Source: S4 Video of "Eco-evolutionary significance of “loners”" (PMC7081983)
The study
The authors starve natural isolates of D. discoideum collected at one location, let them develop on non-nutrient agar, and ask how individual cells behave during the collective, multicellular stage and whether this depends on strain and on agar concentration.

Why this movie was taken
It is one of a set of time lapses of different strains on different agar concentrations. Here it is the strain NC28.1 on 3% agar. Cells grown on bacteria were washed free of food and plated evenly. They carry no fluorescent marker; this is a single transmitted-light view, taken with a DSLR camera on an inverted microscope with a 4× objective. One picture every 5 min, 288 frames. The printed clock (hours:minutes) starts at 00:05 and reads 00:00 in the last frame, apparently having wrapped round at 24 h. Scale bar 0.3 mm. The white bar growing along the top edge appears to be a progress bar. The image corners are dark throughout.

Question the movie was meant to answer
What do the starved cells do over time, and how are cells distributed across the field at different stages?

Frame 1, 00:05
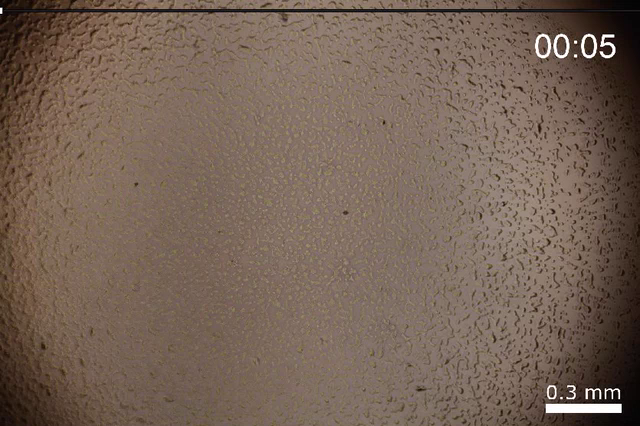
The amoebae here have just lost their bacterial food, and most already sit in small groups rather than alone. Short, irregular strings and rounded clumps, mostly 20-60 µm long, cover the whole field with bare agar between, and there are no streams, mounds or large clearings. A single cell is about 10 µm across, so each of these marks probably holds several touching cells. The stronger relief toward the sides probably reflects uneven illumination, so I would not read it as a density difference.

From other work, starvation stops growth and switches on developmental genes, including those for making, sensing and degrading cAMP. After some hours, cells relay cAMP pulses outward, crawl toward the source and adhere head to tail in streams. These streams build mounds, which become slugs and finally fruiting bodies of dead stalk cells and viable spores. Some cells never join; these loners remain on the agar and can resume growth if food returns (PMC4184345).

The experiment asks how NC28.1 cells divide between aggregating and staying behind, and where each group ends up. Firm 3% agar could alter cell movement or the spread of the signal. This patchy but field-wide covering is the starting point; it cannot show whether signalling has begun.

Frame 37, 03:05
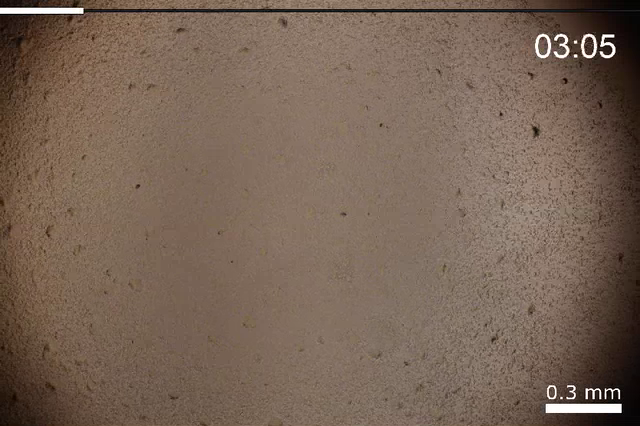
The starved amoebae have spread out of early clumps into a near-even layer, so this is dispersal rather than the start of development's aggregation. The short strings first become fewer, rounder clumps, most distinct around 01:35 to 02:05, as some contract or merge. Meanwhile, fine grains about the size of single cells fill the gaps, until by 03:05 only scattered clumps remain.

The clumps probably formed as washed cells stuck together through the weak, calcium-dependent adhesion known in early starved cells, perhaps helped by the plating liquid drawing them together as it soaked into the agar. Cells then likely gripped the agar and crawled out. Clump loss in nearly every part of the field, without streams or a shared centre, argues against cAMP-guided gathering, though it cannot exclude weak early signalling. This layer is the better baseline for where cells later aggregate or stay behind.

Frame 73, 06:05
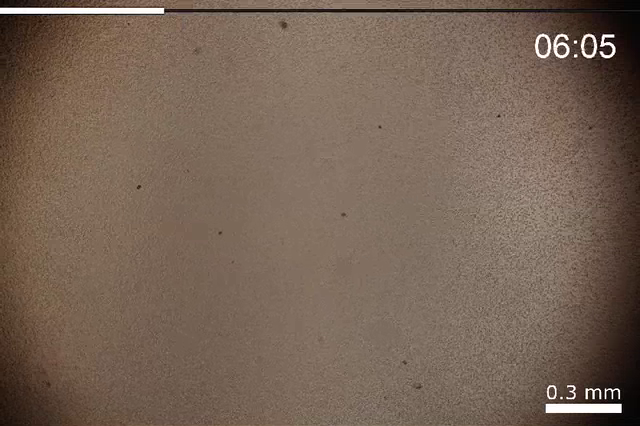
Most of the starved amoebae finish dispersing and then hold an even layer, still without streams or mounds. The remaining clumps loosen mostly between 03:05 and 04:05. The largest one frays into smaller pieces and is gone by about 04:35, leaving cell-sized grains evenly spaced around its former site. Cells probably crawled out of the clumps as their mutual contacts gave way to grip on the agar. Mutual repulsion is possible, but random crawling alone would also even out the layer.

From 04:35 to 06:05 the layer barely changes, with no streams, mounds or clearings. In lab strains, cAMP relay often starts around this age, so these cells may be building their signalling machinery unseen. Pulses about 6 min apart (PMC10865387) would be hard to catch in pictures taken every 5 min.

One small clump near the lower-left edge shrinks but does not disperse, and it is still there at 06:05; it could be cells that stayed together or trapped debris. A few sharper specks also stay fixed throughout, so some of what I called clumps at 03:05 were probably debris or dead cells. The smoother middle probably reflects lower optical contrast, not missing cells.

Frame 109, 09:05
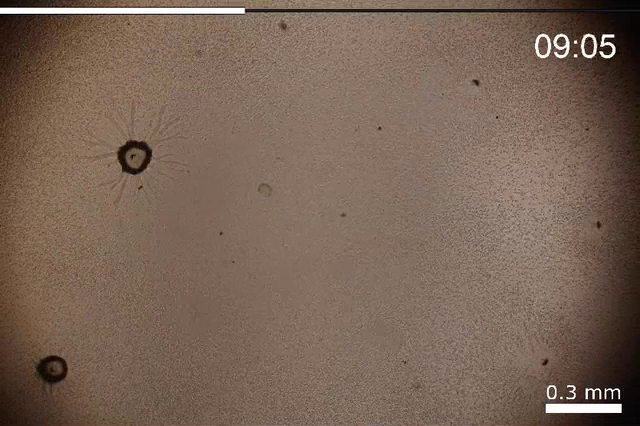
The starved amoebae have begun aggregating, first around two centres on the left and then, more faintly, around three on the right. Beside the clump that persisted near the lower-left edge, a second dark spot appears by 06:20, and short branching streams converge there by 07:35; leftover grouped cells may have seeded this centre. A dark spot appears at the upper-left site by 06:35, faint radial streams surround it by 07:35, and its cells form a mound by 08:05 and a compact one about 0.14 mm wide by 08:35. By 09:05 its streams are sparser as their cells move in, and the lower-left centre has rounded up too. The dark rims probably come from light bending through domed mounds, so they need not mean hollow ones.

Convergence on separate points fits chemotaxis to relayed cAMP, with adhesion holding the streams together, though the signal itself is unseen. Streams reach only about 0.2-0.25 mm from the upper-left centre.

On the right, small dark bodies appear between 08:25 and 08:50 where nothing lay before, and the lower-right ground smooths around its body by 09:05. They are probably young aggregates rather than debris. Elsewhere the layer stays even, so it is too early to call those cells loners. The small disc in mid-field, first seen at 08:55, is unidentified. The fixed speck beside the upper-left mound did not become its centre, supporting my debris reading.

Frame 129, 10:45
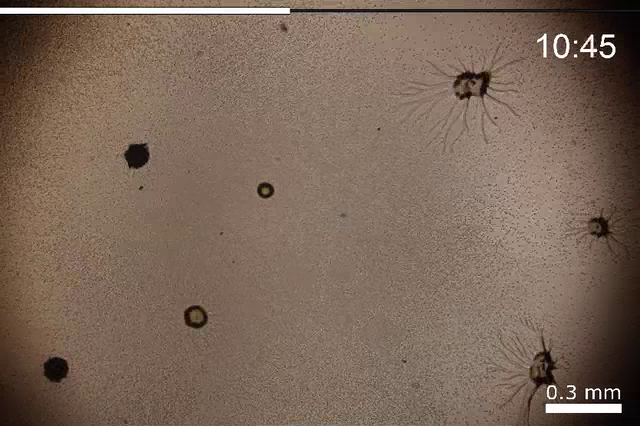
The amoebae on the right now gather in a second round of aggregation, about an hour and a half to two hours after the left-hand centres, so this population develops out of step. Cells form faint radial streams around the lower-right body by about 09:15 and the upper-right body by 09:20. The upper-right streams are thick and branching by 10:05, reaching about 0.3 mm; by 10:45 fewer streams feed a broad, irregular loose mound. Lower-right streams are distinct by 09:40 and right-edge ones by about 10:00, so all three were young aggregates. Local differences in when cells begin relaying cAMP probably explain the delay.

The two left-hand mounds lose their streams and become opaque, the upper one narrowing to about 0.1 mm. Their cells are probably packing tightly and piling upward.

Many cells remain as separate grains between the right-hand streams. They are candidate loners, but could still join. The two mid-field rings are probably mounds as well. The larger one grows from a faint smudge at 09:25 through a crescent into a dark-rimmed ring about 0.1 mm wide, the course the upper-left mound took, and short radial lines surround it by 10:45. The smaller one, about 0.07 mm wide, thickens its rim likewise but shows no lines.

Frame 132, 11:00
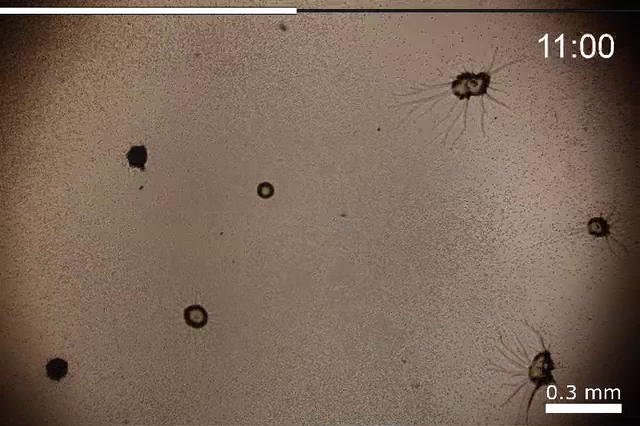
The right-hand aggregates are now drawing in the cells already in their streams rather than recruiting new ground. Around the upper-right mound, the outer ends of several streams retreat by roughly 25-45 µm in 15 min, about 2-3 µm/min, and the short upper streams thin or vanish. The right-edge mound also loses stream length and rounds up. The trailing cells are probably following cAMP relayed from the mound while staying attached to those ahead, so each stream shortens from its tail. The upper-right mound remains broad and irregular, so its cells have not yet packed as tightly as those on the left.

The upper-left mound keeps contracting, from about 0.1 to 0.08 mm, and a small nub stands out on its lower right at 11:00. It could be an early tip or a late clump of cells.

The separate cells between the right-hand mounds stay scattered and form no new streams, which strengthens their case as loners, though a later centre could still recruit them. The short lines around the larger mid-field ring persist, as expected if neighbouring cells are lining up toward it.

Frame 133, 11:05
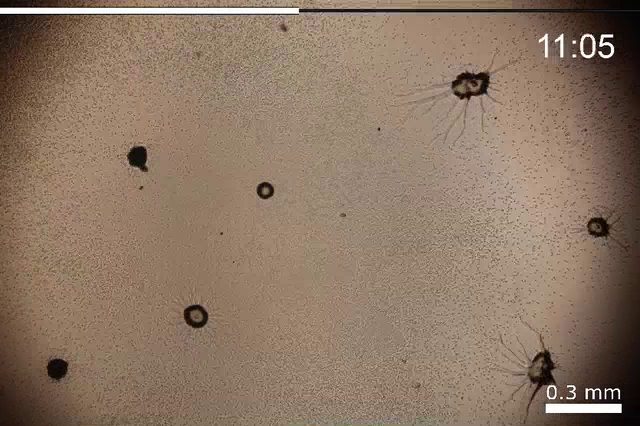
The larger mid-field ring is clearly an aggregate: short lines radiate from most of its rim, about 30-50 µm long, as amoebae line up toward it. Its cells gather about an hour behind the right-hand ones and over a much smaller distance. The image is brighter and crisper in this frame, so the lines may have become clearer rather than longer. The smaller ring still has no such lines, though its thick rim and pale centre match those of its neighbour.

The nub on the upper-left mound has grown into a distinct lobe in 5 min, while the mound body keeps shrinking, so the lobe probably gains cells from the mound rather than from outside.

Around the upper-right mound, a few outer stream ends pull in by about 20-40 µm while others barely move, and the mound keeps its irregular outline. Cells are probably still crawling inward along streams faster than the mound can compact.

The single cells between the right-hand mounds look more distinct but form no new streams. They remain candidate loners, and the sharper image does not mean more of them.

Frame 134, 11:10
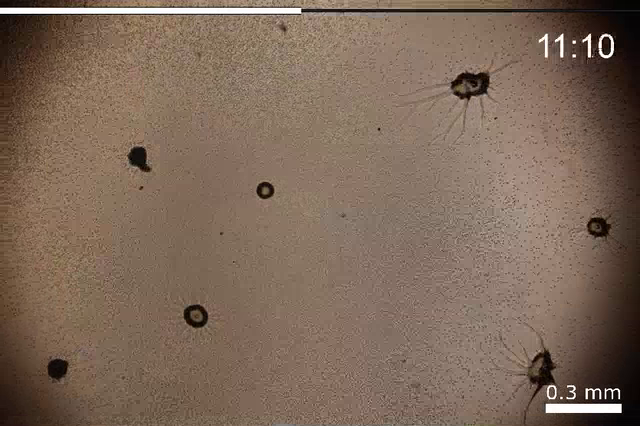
The oldest upper-left aggregate is moving from mound to tipped mound, about three hours after its cells formed a mound. The lobe on its lower right now reaches about 15 µm farther past the mound's edge, while the mound body and the separate debris speck nearby stay put. In other work, prestalk cells sort to form a tip that acts as an organiser, leading the mound into a slug or fruiting body. That is probably what this lobe is: it has lengthened in each picture since 11:00, which a passing cell clump would be less likely to do. The lower-left mound, of similar age, shows no clear lobe.

The right-hand aggregates keep their main streams and irregular mounds, while some of their finer streams weaken as their cells move in. The lines around the larger mid-field ring remain as clear as before, so cells are still lined up toward it. The smaller ring shows no lines, and candidate loners stay scattered between the right-hand mounds.

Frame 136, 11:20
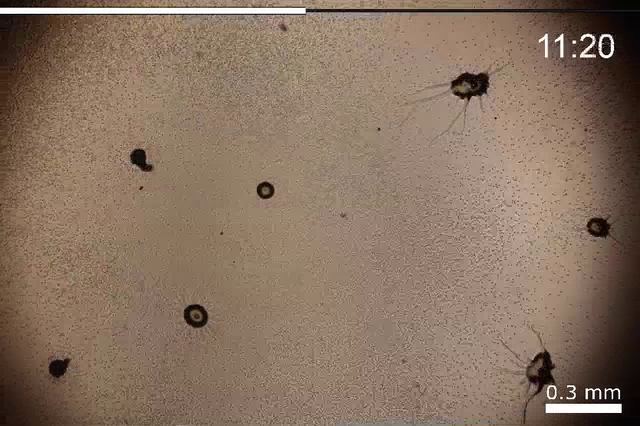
The lower-left aggregate now appears to be forming a tip, joining its upper-left neighbour about fifteen minutes later. A small projection is just visible on its upper right at 11:15 and stands out by about 30 µm at 11:20. The upper-left lobe persists and its junction with the mound looks more pinched, so a passing clump is less likely still. Prestalk cells are probably sorting into these tips, though without a marker I cannot identify them. The tips point in different directions, so nothing here suggests a shared cue.

The right-hand aggregates keep taking in their streams: the upper-right mound loses several finer strands below it, its left-hand streams shorten by at least 40 µm, and the right-edge mound keeps few. The single cells between them remain scattered as the streams drain past, still candidate loners. Lines persist around the larger mid-field aggregate.

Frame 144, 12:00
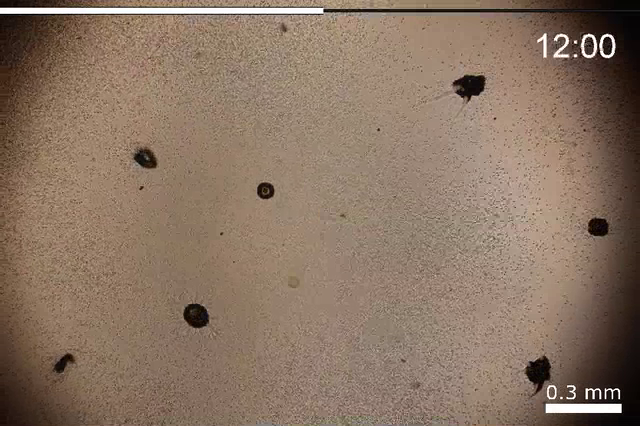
The two oldest aggregates are passing from tipped mounds to finger-like slugs, while the right-hand mounds finish aggregation. In the lower-left aggregate the tip lengthens and bends as the rounded base shrinks, leaving a narrow body about 0.1 mm long, so cells are probably moving into a finger led by the tip. The upper-left tip extends, hooks back by 11:35 and then closes against the base into an oval, which fits a finger curling or rising off the agar, though this flat view cannot show height.

On the right, the right-edge mound loses its last clear streams and becomes opaque, and the other two keep only short remnants as their pale interiors fill in, probably through packing and piling up. Separate cells remain scattered after the streams drain, strengthening the case for loners.

The larger mid-field aggregate also darkens across its centre and keeps fine radial lines. The smaller ring develops a dark core inside its pale centre, as the left-hand mounds did before turning opaque, so it is probably an aggregate too. A new pale disc between them and the right-hand mounds, clear by 11:55, is unidentified.

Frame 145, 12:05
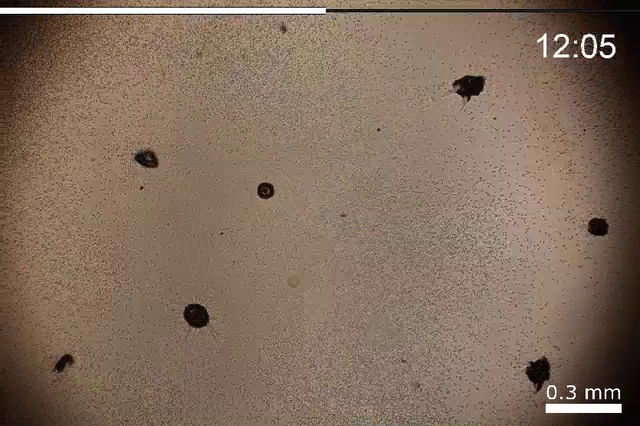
The right-hand aggregates are taking in the last of their streams, leaving behind cells that did not join. The upper-right mound's remaining left-hand strand withdraws most: its visible end pulls back by roughly 120 µm in 5 min, while its lower strand shortens by about 30-40 µm and the lower-right mound's tail slightly. The lower strand's pace fits crawling cells. The left-hand strand had already become pale and its visible end had shifted in and out over the last pictures, so much of the faster loss is probably a thin trail fading from view, perhaps with some elastic recoil. The mounds barely change outline, so the last arrivals add few cells.

The single cells remain scattered across the ground these strands crossed, so most are unlikely to be stragglers in transit. They remain candidate loners, with a sharper image making them more distinct.

The upper-left finger changes from an oval to a wedge, and the lower-left one looks less hooked, probably as both bend or tilt. The larger mid-field aggregate keeps its radial lines; the pale disc stays unresolved.

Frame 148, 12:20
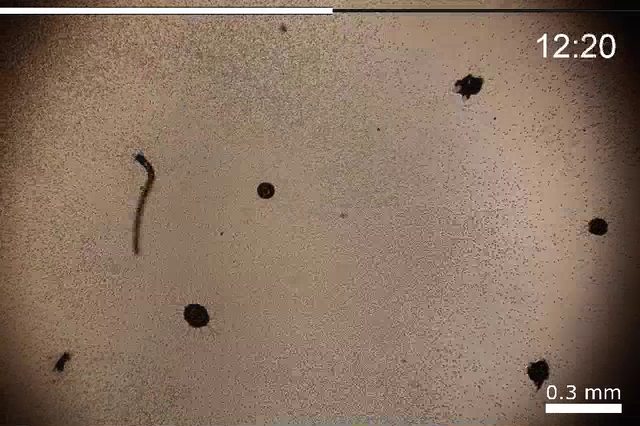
The upper-left aggregate has become a long, slender finger, probably the first slug, and is likely toppling onto the agar. Its base stays at the old mound site while the free end reaches outward, visible only as a blurred stub at 12:10, to about 0.23 mm at 12:15 and 0.41 mm at 12:20. Gaining about 0.18 mm in 5 min (nearly 40 µm/min) is fast for cells crawling in a small slug. The far end also sharpens as it lengthens, as expected if a finger that had grown upward is swinging down into focus. Active elongation may contribute. This favours rising over curling for the earlier oval and wedge, and most of the extension probably happened unseen along the viewing axis. The free end is probably the prestalk tip, though nothing marks it.

On the right, the upper-right and lower-right mounds absorb more of their remnants, while single cells stay scattered between them, still candidate loners. The smaller mid-field ring's pale centre almost closes between 12:10 and 12:20, so this aggregate, like its larger neighbour 20 min earlier, is probably packing and piling up.

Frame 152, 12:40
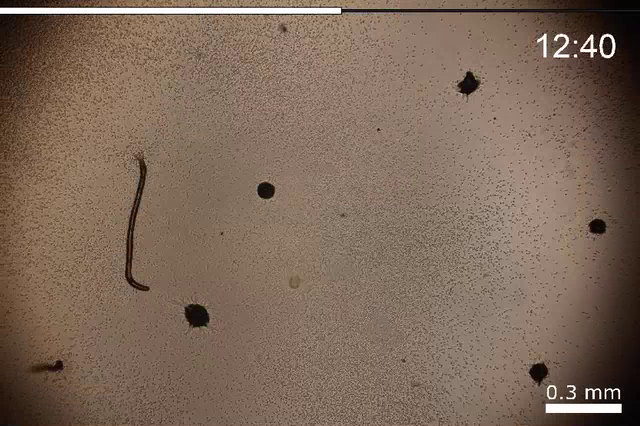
The upper-left aggregate is now a slug that has probably landed and begun to crawl. Its free end advances about 0.12 mm by 12:25, stops by 12:30, then bends toward the larger mid-field aggregate and gains about 40 µm per 5 min. This slower pace of 7-8 µm/min fits crawling, whereas the earlier rush fits a falling finger. The rear stays at the mound site, but its dark knob shrinks to fine strands, so basal cells are probably being drawn into a body now a little over 0.6 mm long. The bend shows the leading end steering, toward a cue I cannot identify.

The lower-left finger repeats the sequence about 25 min later: it foreshortens by 12:30, as if standing upright, then leans outward as a blurred, 0.1 mm stalk-like projection.

The smaller mid-field aggregate is now wholly opaque, a compact mound. The upper-right mound tightens and gains a point, possibly an early tip. Single cells remain scattered around all of them.

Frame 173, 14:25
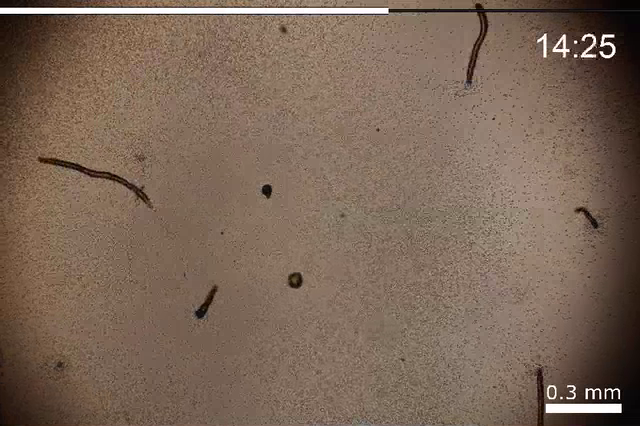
The oldest aggregates are now migrating slugs, and the right-hand mounds follow about an hour behind. The upper-left slug's rear detaches by 12:55, leaving scraps and a thin trail, probably shed cells and slime sheath. Its front turns back before reaching the larger mid-field aggregate, so that was probably not its target, then passes the old mound site at roughly 8-13 µm/min. The rear follows the same curve, as expected when the front steers and the body pushes along behind. The lower-left slug leaves its base and then the field.

The right-hand mounds drain into fingers: the upper and lower ones become slugs heading in nearly opposite directions, while the right-edge finger stays about 0.1 mm long. These headings suggest no common cue such as light.

The larger mid-field aggregate raises a finger; the smaller gains a point by about 14:10. The pale disc develops a dark rim, so it may be a late aggregate. Single cells join no slug, but they are not static: most shift by nearly a cell's width or more in 5 min. On the ground the upper-right mound had emptied, visible cells rise from about 960 to 1,140 per mm², while neighbouring ground barely changes. They are probably wandering in from denser ground, with some shed by the departing slug.

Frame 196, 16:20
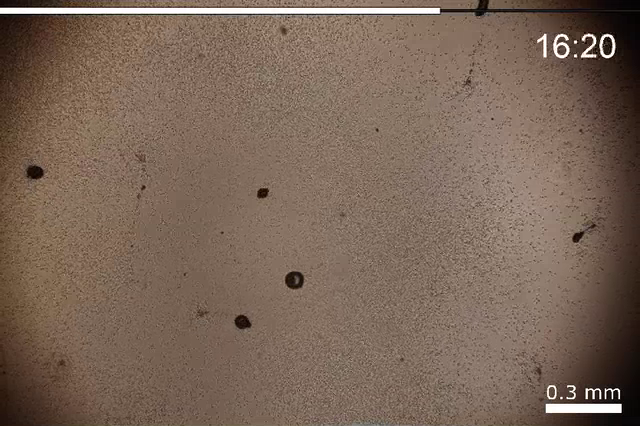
The slugs are ending migration and probably beginning culmination. In the upper-left slug, the front slows to about 3 µm/min and turns down while the rear keeps arriving at roughly 8-16 µm/min. The body shortens from 0.5 to about 0.24 mm by 15:05, then forms a stationary disc about 0.08 mm wide by 15:25. Its cells are probably piling up under a raised tip. The disc narrows slightly by 16:20, perhaps as it lifts, but no stalk is visible from this angle. The upper-right slug rounds up similarly at the field's edge.

The larger mid-field finger lands, leaves its base by 15:40 and compacts by 16:20, so its migration is very brief. The smaller mid-field aggregate stretches into a finger about 0.08 mm long by 15:45, shifts hardly at all, and also compacts by 16:20. The right-edge finger moves only about 0.1 mm before compacting. The larger mid-field and right-edge bodies leave scraps or a trail, probably shed cells and sheath.

The pale disc grows from about 57 to 74 µm and thickens its rim, as earlier mounds did, so it is probably a late aggregate, though it has no tip. Single cells stay out of all these bodies and keep refilling the emptied ground around the former upper-right mound, rising from about 1,140 to 1,340 per mm² while a neighbouring patch stays near 1,200.

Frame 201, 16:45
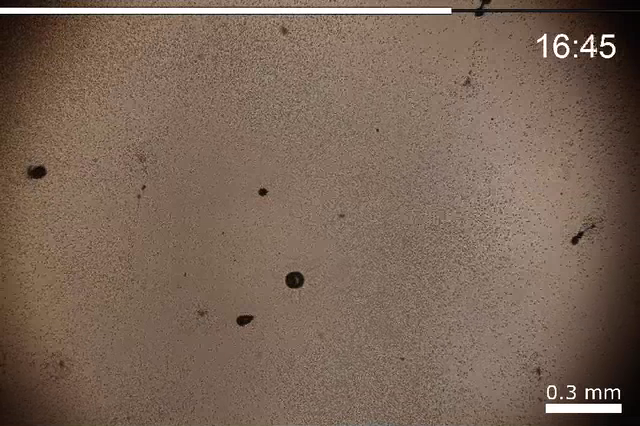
The compacted bodies are reshaping as expected early in culmination, with tips probably rising off the agar. The larger mid-field body's small nub lengthens and swings from lower right to upper right while its rounded base flattens, as a raised tip would if it leaned and turned. The upper-left body gains a blurred lobe beside its dark core, probably a part lifted out of focus. The smaller mid-field aggregate narrows from about 45 to 35 µm, perhaps becoming a more upright column. From other work, prestalk cells then enter a cellulose tube and build the stalk that lifts the prespore cells.

At the upper edge, the upper-right body draws out into a thin strand rising from a dark knob, probably the first stalk here. The right-edge body advances only about 15-20 µm and develops a waist behind its front; it may be thinning into a stalk or shedding rear cells.

The pale disc's remaining bright crescent nearly closes, and fine radial lines appear around it from 16:35. Nearby amoebae are therefore lining up toward it, which makes it a late aggregate rather than a droplet. Some cells passed over by the earlier centres can still respond. Other single cells stay scattered and join none of these bodies, which fits loners.

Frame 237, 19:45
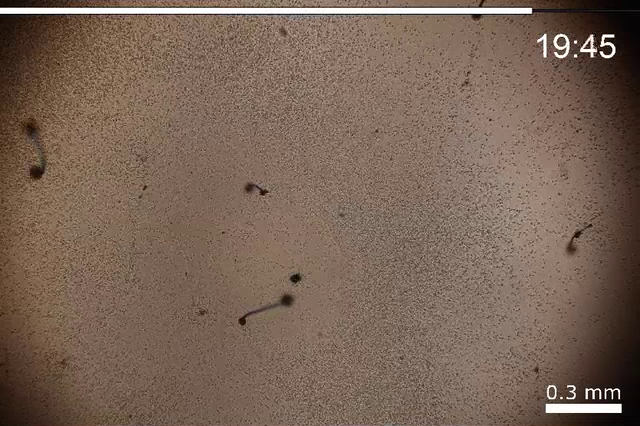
The aggregates are culminating: each is building a stalk that carries its cell mass off the agar. In the larger mid-field body, a narrow neck separates head from base by 17:15 and lengthens steadily, holding a blurred, rounded head about 0.2 mm from its sharp base by 19:45, roughly 1 µm/min in projection. The upper-left body extends a curved stalk of similar length from about 17:35. The smaller body makes only about 60 µm, perhaps because it has fewer cells or points toward the viewer. The right-edge waist now looks like a young stalk under a lifting head.

From other work, prestalk cells enter the cellulose tube at the tip, swell and die, while prespore cells rise and encapsulate; neither is visible here. The large knob left at the upper-left base may be a basal disc. Despite unequal migrations, these bodies culminate within about an hour of each other.

The late aggregate, the former pale disc, draws in a few neighbours: lines radiate from it most clearly around 17:35 and are gone by about 18:50. It meanwhile turns irregular and tightens from about 70 to 40 µm without a stalk, probably as its cells compact. The other single cells still join no aggregate, as expected of loners.

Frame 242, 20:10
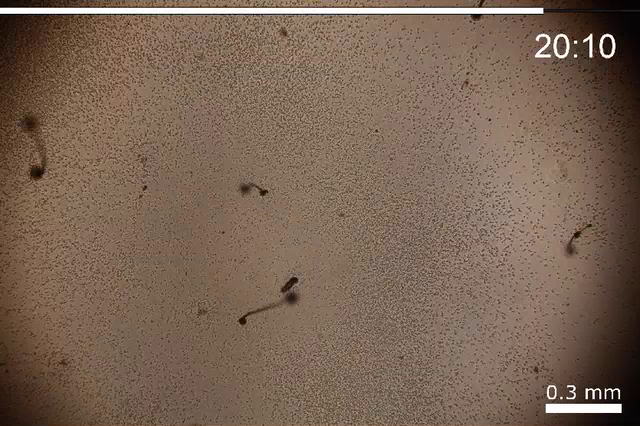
The late, small aggregate now pushes out a finger while its neighbours are already culminating. A nub appears at its lower left by 20:00, and by 20:10 it is a sharp-edged body about 75 µm long and 30 µm wide, with its other end nearly in place. Its earlier compaction into a tight mound thus leads to the same finger stage as in the larger aggregates. Most elongation shows between 20:00 and 20:05, so a raised finger may have tipped onto the agar, though active extension is also possible. It is too early to say whether it will migrate. It lags the first fingers by nearly eight hours, and its radial lines appeared only from 16:35, so its cells gathered late; why they responded late is not visible.

The two mid-field fruiting bodies each lift their heads about 20 µm farther, keeping near 1 µm/min as stalk building presumably continues. The right-edge body barely changes.

Candidate loners look crisper from 20:05 because the picture sharpens, not because there are more of them, and they show no streaming toward the late finger.

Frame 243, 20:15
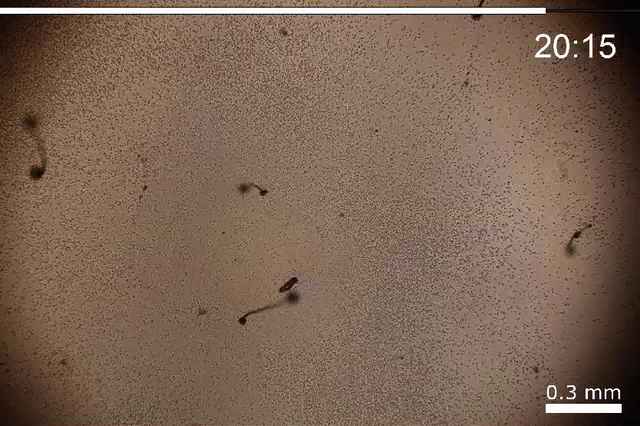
The late aggregate's finger is still changing shape, but it is not yet clearly migrating. Its lower-left end reaches about 10-15 µm farther while the other end stays nearly in place, much slower than its sudden appearance between 20:00 and 20:05. That slowdown fits a finger that has already tipped onto the agar, and its cells are now probably stretching the body or beginning to crawl. A paler streak opens inside its dark outline; light bending through a rounded body can do this, so it need not be hollow.

The older fruiting bodies shift their heads by only about 5 µm, consistent with slow stalk building but too little to measure over one interval. The right-edge body holds its shape.

The single cells keep their scattered pattern and form no streams. They are sparser around the former right-hand mounds and denser toward mid-field, probably because those mounds drew in many, but not all, of the cells nearby. The remaining cells are the candidate loners.

